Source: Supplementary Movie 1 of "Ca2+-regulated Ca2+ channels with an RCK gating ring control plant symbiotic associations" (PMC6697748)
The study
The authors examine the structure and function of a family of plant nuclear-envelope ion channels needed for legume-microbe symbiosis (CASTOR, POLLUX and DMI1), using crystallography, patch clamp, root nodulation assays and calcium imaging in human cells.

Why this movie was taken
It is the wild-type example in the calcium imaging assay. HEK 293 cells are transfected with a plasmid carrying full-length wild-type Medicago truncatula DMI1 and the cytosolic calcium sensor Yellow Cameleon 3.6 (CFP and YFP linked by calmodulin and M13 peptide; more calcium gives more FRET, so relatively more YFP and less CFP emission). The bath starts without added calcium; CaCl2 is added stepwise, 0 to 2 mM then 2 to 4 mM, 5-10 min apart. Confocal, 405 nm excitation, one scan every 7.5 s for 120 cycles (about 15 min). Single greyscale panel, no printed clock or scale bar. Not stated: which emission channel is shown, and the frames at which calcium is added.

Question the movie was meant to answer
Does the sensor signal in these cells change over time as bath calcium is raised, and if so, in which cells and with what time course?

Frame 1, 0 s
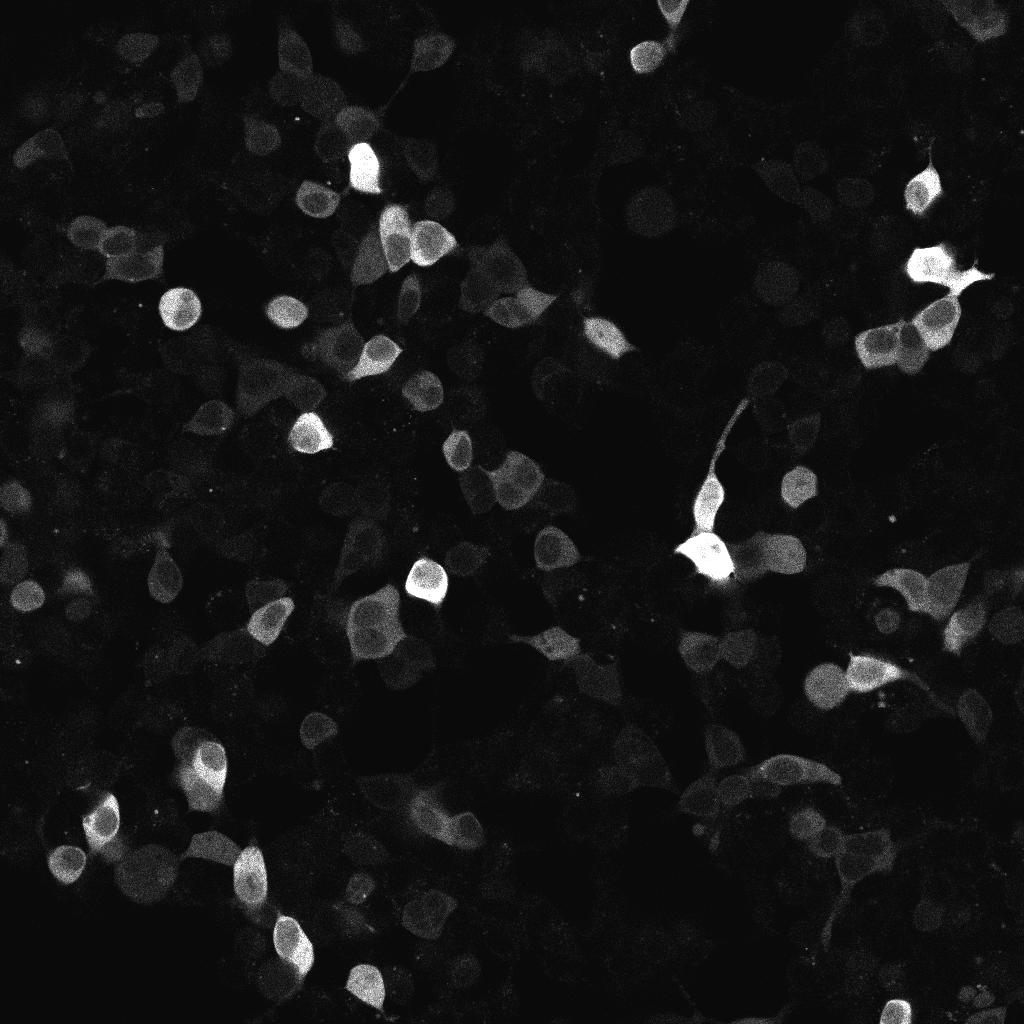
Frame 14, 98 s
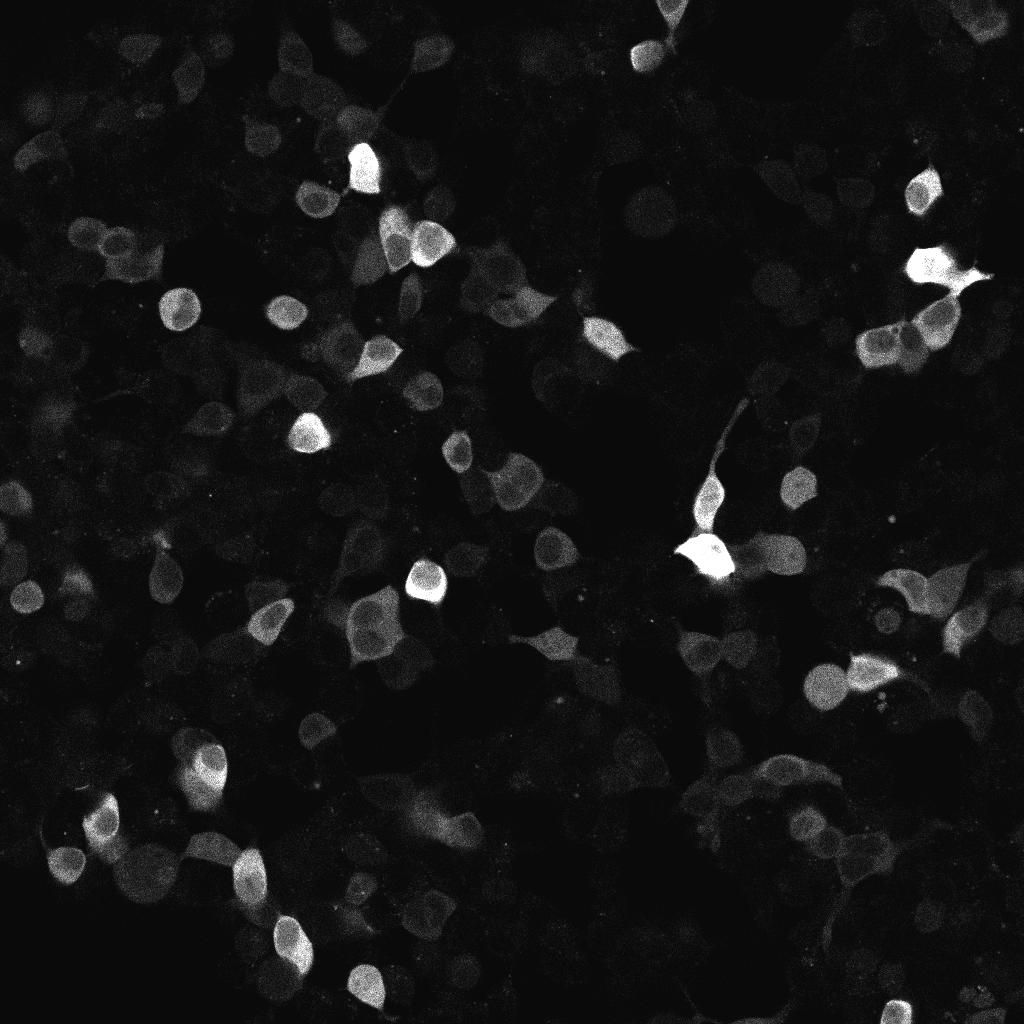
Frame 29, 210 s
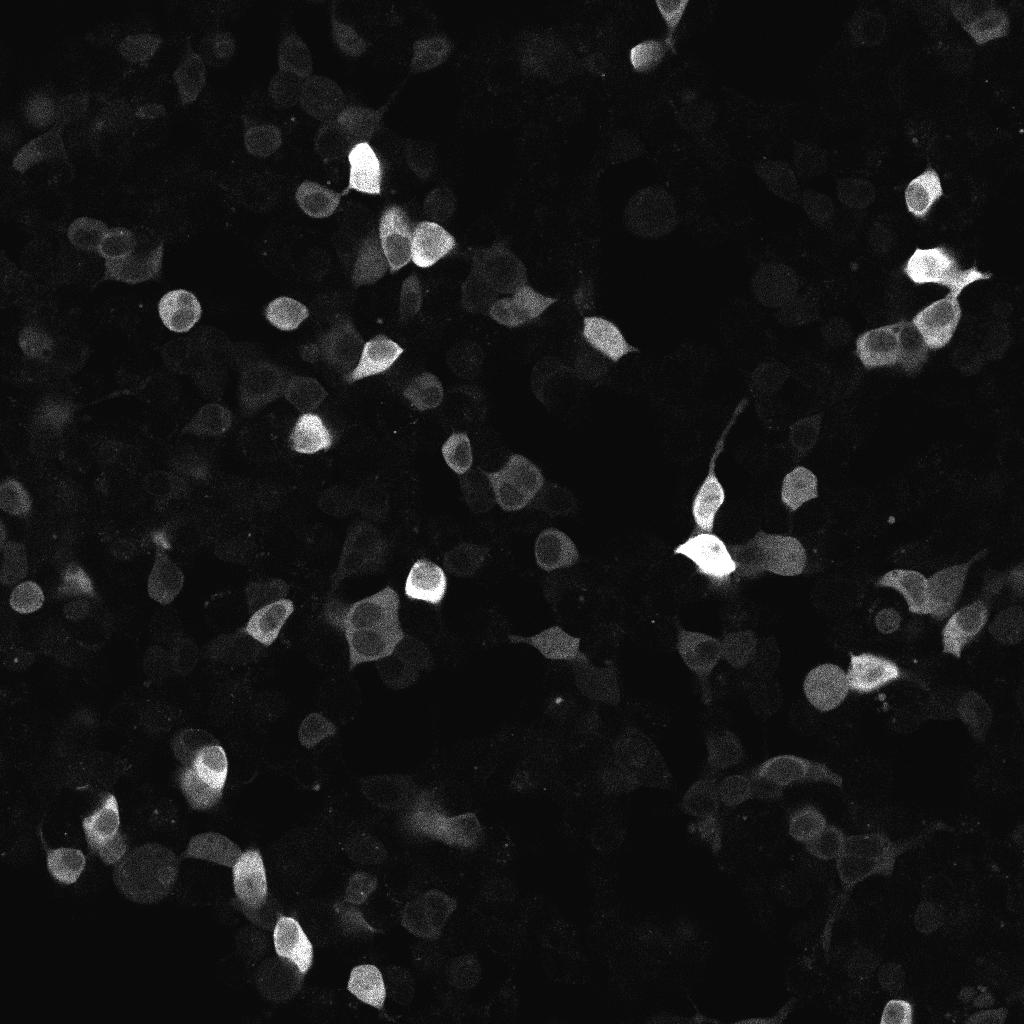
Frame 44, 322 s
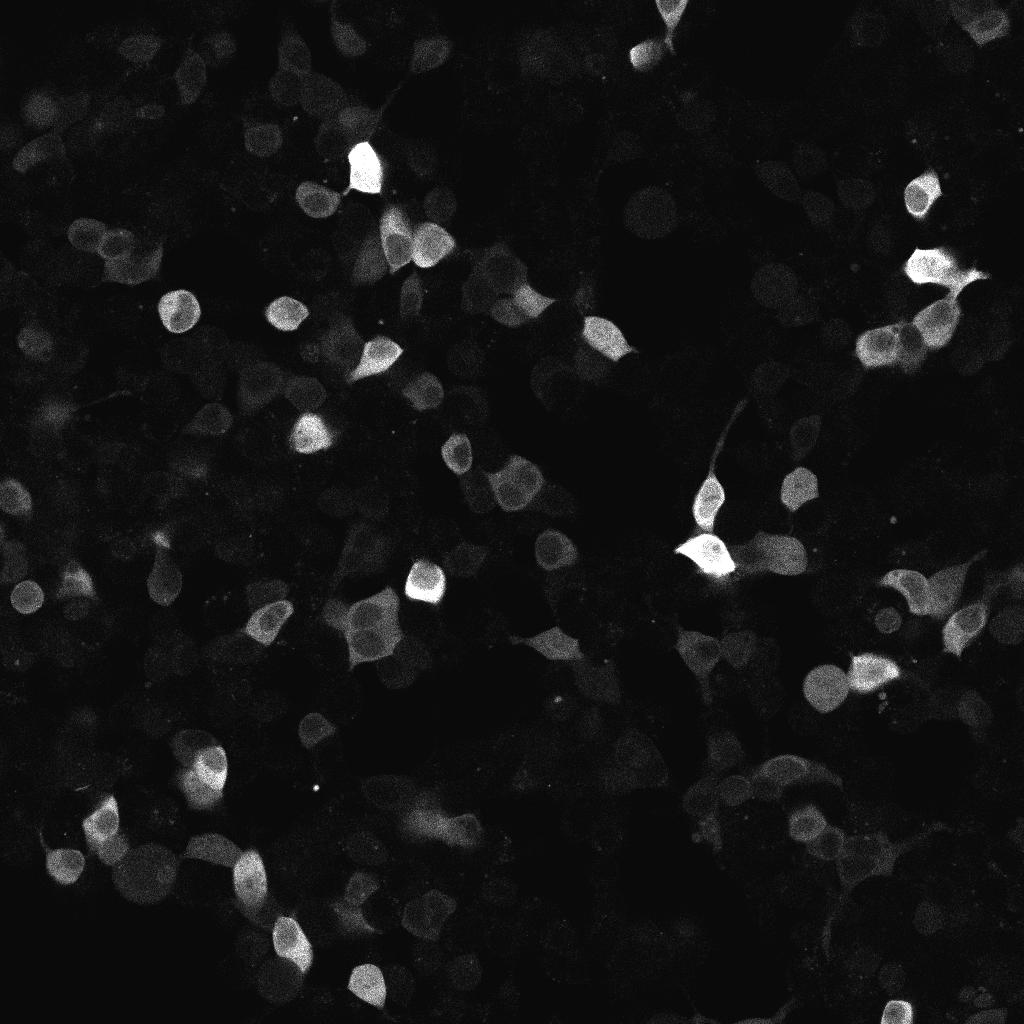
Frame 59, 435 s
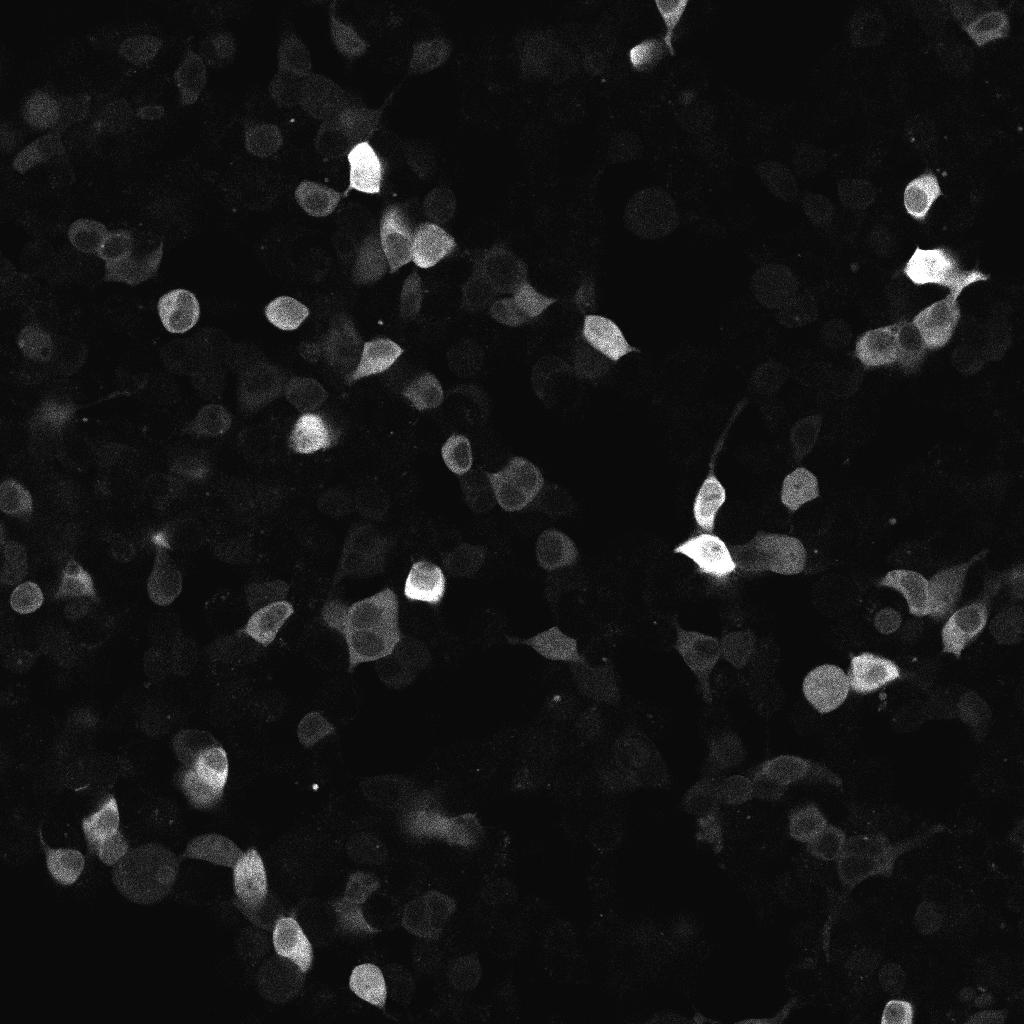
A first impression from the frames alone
Calcium spiking runs from the first scans, and its overall pace does not follow the planned calcium steps. My notes record about six to eight transients per scan throughout, 43-52 of 102 followed cells active in each two-minute block, unchanged spike size and no common step or plateau. If the bath really starts without added calcium, stores could supply these spikes, with plasma-membrane entry not setting the rate. Contaminating calcium, additions made outside the shown interval, a sensor near saturation, or a response to 405 nm light would give the same picture. The background leads one to expect a response to raised calcium, so a steady rate needs explaining.

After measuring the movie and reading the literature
Steady calcium spiking with no step-up
In this one movie, about 40-64 of 123 followed human cells carrying a plant calcium channel flash with brief, unsynchronised calcium spikes from the first minute and their overall pace never visibly steps up, but when calcium was added is unknown, so the cause is untested.

Untested first: the movie carries no addition times, no calcium-free lead-in, no second channel and no control movie. What sets the spike pace therefore cannot be tested here.

What is seen holds up in one movie. Cells brighten briefly and return to rest, mostly within one 7.5 s scan, at different moments in different cells. Of 123 followed regions, 64 spike at least once by the main detector and 40 by a stricter one that needs no baseline. Spiking is present at the start: 22 regions spike in scans 2-11, against 4 false alarms of the opposite sign. My first count of 39 was inflated at the movie's edge.

The pace does not step up. Strict counts per 150 s are 55, 59, 61, 51, 62 and 51, and spike size is constant. Simulated rises from 70% of the rate are caught in 97% of runs when placed mid-movie; the data give p=0.998. This negative has limits: a doubling at scan 5 is found only half the time, and small rises can be missed. One measurement went the other way, a fall to 0.77 after scan 70 (p=0.032), but it disappears in the strict count. Resting brightness shows no shared jump; a 3% jump would have been seen, a 1% jump would not.

The interpretation stays open. That stores supply the spikes is also the authors' suggestion, and the short form of the channel sits mainly in ER and nuclear membranes. But to say that bath calcium does not set the rate, calcium must change in view. Methods give 0-2-4 mM additions without frames; the text says spikes follow addition to 4 mM; all three spiking traces in Fig. 7c are active from time zero. I favour calcium raised before the shown interval or in its first minute (0.65). Against me, Methods do not say additions preceded imaging, and the caption speaks of a response to the increase.

Light alone is unlikely: controls in the same assay are flat. RyR2 in HEK cells raises its rate and active fraction with external calcium; if DMI1 does too, a mid-movie addition should have shown. A DMI1 exception cannot be excluded (0.07).

The paper already plots spiking from time zero. What I add is a population count and a powered null for one movie; it shows spiking, not its induction by calcium.

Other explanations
1. Additions fell mid-movie but spiking is store-paced and insensitive to bath calcium: about 0.13. For: Methods; ER/nuclear membrane location, shown for the 2TM construct. Against: authors report calcium-induced spikes; RyR2 rate tracks bath calcium and needs store-operated entry. Not tested.
2. Mid-movie additions, but carried-over calcium had already given a ceiling response (bath lists no chelator): about 0.13. For: some RyR2 cells are scored as oscillating in the 0-0.3 mM range. Against: a ceiling well below 2 mM is unsupported. Not tested.
3. 405 nm light as sole cause: about 0.03. Against: empty vector and D470A 0.0%, E521A and E521Q 1.4% spiking in the same assay. A light-plus-DMI1 effect is not excluded.
4. Additions caused a rise below detection (under about 25%): about 0.04 (power 64% at ratio 0.8).
5. Saturation or display clipping: about 0.02. Against: spikes still rise about 20% with constant size; only 0.19% of pixels saturate.

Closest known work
Nearest: PMC6697748, the source (opened): same assay; Fig. 7c already plots spiking from time 0. Left as new: only the count over 123 regions and a powered null for a step.
PMC7202670 (passages opened): HEK293-RyR2, nominally free to 1 mM external calcium; rate rises with calcium and needs store-operated entry. Same kind of release-channel oscillation; differs in channel and in showing calcium dependence.
PMC5621672 (passages opened): RyR2 HEK cells, 0-2 mM; fraction oscillating rises with calcium.
PMC11839481 (passages opened): DMI1 sets nuclear oscillation pace in Medicago roots; different system.
Refs 12 and 13, earlier DMI1-HEK work, not read: two ids tried from memory were not in the open collection.

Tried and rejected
Count of 39 early spikers: inflated by edge baselines, replaced by 22. Real slowing (p=0.032): vanishes in the baseline-free detector. Shared flicker, focus jump or drift: steady. Hidden recruitment or synchrony: not found. Finding the addition frames in pixels: none stands out. Violet-light literature: nothing specific found.

